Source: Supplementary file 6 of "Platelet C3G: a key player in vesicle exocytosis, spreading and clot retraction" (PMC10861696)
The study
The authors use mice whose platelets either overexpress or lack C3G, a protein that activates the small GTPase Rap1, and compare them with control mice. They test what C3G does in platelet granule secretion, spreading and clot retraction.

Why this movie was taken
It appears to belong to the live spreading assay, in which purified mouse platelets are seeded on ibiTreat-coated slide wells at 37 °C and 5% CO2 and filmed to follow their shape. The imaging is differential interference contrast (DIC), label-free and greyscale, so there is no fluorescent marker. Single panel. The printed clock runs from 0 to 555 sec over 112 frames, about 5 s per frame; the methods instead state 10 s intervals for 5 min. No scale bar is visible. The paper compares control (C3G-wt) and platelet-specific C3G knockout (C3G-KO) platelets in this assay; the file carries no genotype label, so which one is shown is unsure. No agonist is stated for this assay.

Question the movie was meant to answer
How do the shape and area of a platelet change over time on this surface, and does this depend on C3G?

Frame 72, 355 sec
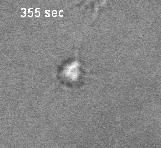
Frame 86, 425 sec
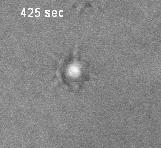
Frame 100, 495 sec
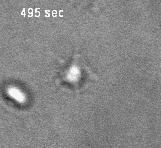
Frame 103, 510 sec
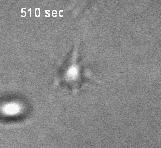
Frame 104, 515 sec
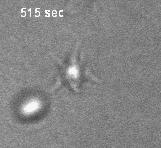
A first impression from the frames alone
A star of probable filopodia keeps its directions for minutes without a resolved lamella filling between them. Seen: from about 295 sec spikes radiate on several sides, and many recur along the same directions to the end, without a sustained wide skirt. Established: platelets often follow filopodia with lamellipodia, but a substantial fraction do not. Inference: the cell may be stalled between the filopodial and lamellipodial stages, for example through weak integrin outside-in signalling to Rac and Arp2/3, which could be linked to Rap1 and C3G; ordinary variation or absence of agonist and ligand explains it equally well. Genotype is unknown.

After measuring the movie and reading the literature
Platelet keeps its spikes but never flattens
In one of the two platelets filmed this way that I opened, about five thin spikes kept the same directions for minutes with no detectable flat skirt between them, while the other platelet spread into a disc; the paper already describes such sustained spikes for platelets lacking C3G.

What cannot be tested comes first: these files carry no genotype label, no actin or Rac marker, and only one platelet per DIC movie. So cause is inferred throughout, and the claim covers one cell.

A platelet landing on a surface usually puts out thin filopodia and then fills the gaps with a flat lamellipodium. The first reader saw one that seemed to stop between these steps, and the pixels agree. Averaging frames keeps the spikes sharp. Five directions are each occupied in 72-92 % of frames from 60 to the end, against 0-2 % in a blank ring, although the directions were picked from overlapping data. Spike amplitude exceeds the largest of 200 blank sites; angular correlation alone does not, because the background drifts slowly. Occupation is not unbroken: runs last 17-35 frames, one direction drops out for about ten frames, and all five are on in every frame only from 95.

The missing skirt holds at this resolution. In file 5, the positive control, a briefly spiky platelet becomes a disc whose edge scores 9.9-12.8 grey levels in almost every sector. The same test in the gaps of file 6 stays below zero. A narrow web inside the body's dark halo remains possible.

Is it a stall? Filming continues about 260 s after star onset, and file 5 formed its disc by about 160 s. But file 6 begins afloat, tethers late and ends soon after the star is complete, so delay and arrest cannot be told apart.

The source paper already gives this result. It says C3G-knockout platelets cannot pass from filopodia to lamellipodia, 'resulting in sustained filopodia', shows delayed spreading live (Fig. 3A) and more filopodial-stage platelets on some ligands (Fig. 4A). It links this to Rac1, WAVE2 and Arp2/3 and explicitly not to Rap1, so half of the reader's mechanism fits and half does not. File 6 is probably the knockout, but no figure panel clearly matches it, another knockout platelet has a skirt-like halo at 480 s, and Fig. S4 was not available.

Elsewhere, live imaging on fibrinogen describes platelets that remain filopodial and recurring tracks of the same filopodium; others separated persistent-filopodia from lamellipodia-driven spreading; Cyfip1-null platelets show a similar shape. Ordinary variation is therefore a strong rival.

I conclude: a sound observation, in 1 of 2 DIC platelets opened, of a phenotype the paper reports. The only increment is measured fixity of direction in one cell. Blinded scoring of many live cells with a membrane dye, timed from contact, would settle delay versus arrest.

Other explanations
Probabilities overlap. 1) Ordinary cell-to-cell variation, or weak ligand and no agonist: about 40 %. For: one cell only; on fibrinogen about 55 % of PRP platelets made the transition and some stayed filopodial (PMC7281675). Against: file 5 spreads, but that is also one cell. 2) Delay, not arrest: about 35 %. For: file 6 starts with a floating platelet, tethers around frame 20 and completes its star in the last 1.5 min; another KO platelet in Fig. 3A has a skirt-like halo at 480 s, which speaks against a permanent block. Against: file 5 needed only about 2 min. 3) Thin lamella unseen in DIC: about 10 %. For: the body is larger and brighter (206 vs 98 px), with a dark halo that could hide a narrow web. Against: a file 5-like skirt would have been detected. 4) Fixed background pattern or noise: <3 %. For: blank blocks correlate up to 0.9. Against: spike amplitude exceeds the largest of 200 blank sites and grows with time. 5) Retraction fibres or tethers, not actin filopodia: about 10 % for some spikes; no label, untested.

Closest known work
Nearest outside the source: PMC7281675 (opened, Results). Live DIC and IRM: on fibrinogen the transition is partial, some platelets remain filopodial, 'vein-like' trails suggest 'the same filopodium is responsible for the repetitive interaction with the surface', and manganese or thrombin restores spreading. Same: stall and recurring filopodial tracks. Differs: ligand, imaging mode, no C3G. Source PMC10861696 (opened): sustained filopodia in C3G-KO; measured as area live and phase fractions in fixed cells. PMC4776100 (opened): 45 platelets live; persistent-filopodia versus lamellipodia-driven spreading, also on smooth substrate. Differs: those on smooth substrate reached similar final shapes. PMC10886774 (opened, passages): Cyfip1-null platelets have filopodia without mature lamellipodia; different lesion. Left as new: only the measured angular fixity in one platelet, itself close to PMC7281675.

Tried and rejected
Half-to-half angular correlation as main proof: came out against (blank 95th percentile 0.83 > 0.81), replaced by amplitude and occupancy. Search for a faint skirt: none in file 6, clear in file 5. Matching Fig. 3A panels to file 6 by eye to fix genotype: no convincing match. Four other movies as controls: not platelet spreading. Further literature searches gave no closer case. Not done: angular persistence of the brief spikes in file 5, and separating regrowth from focus change.

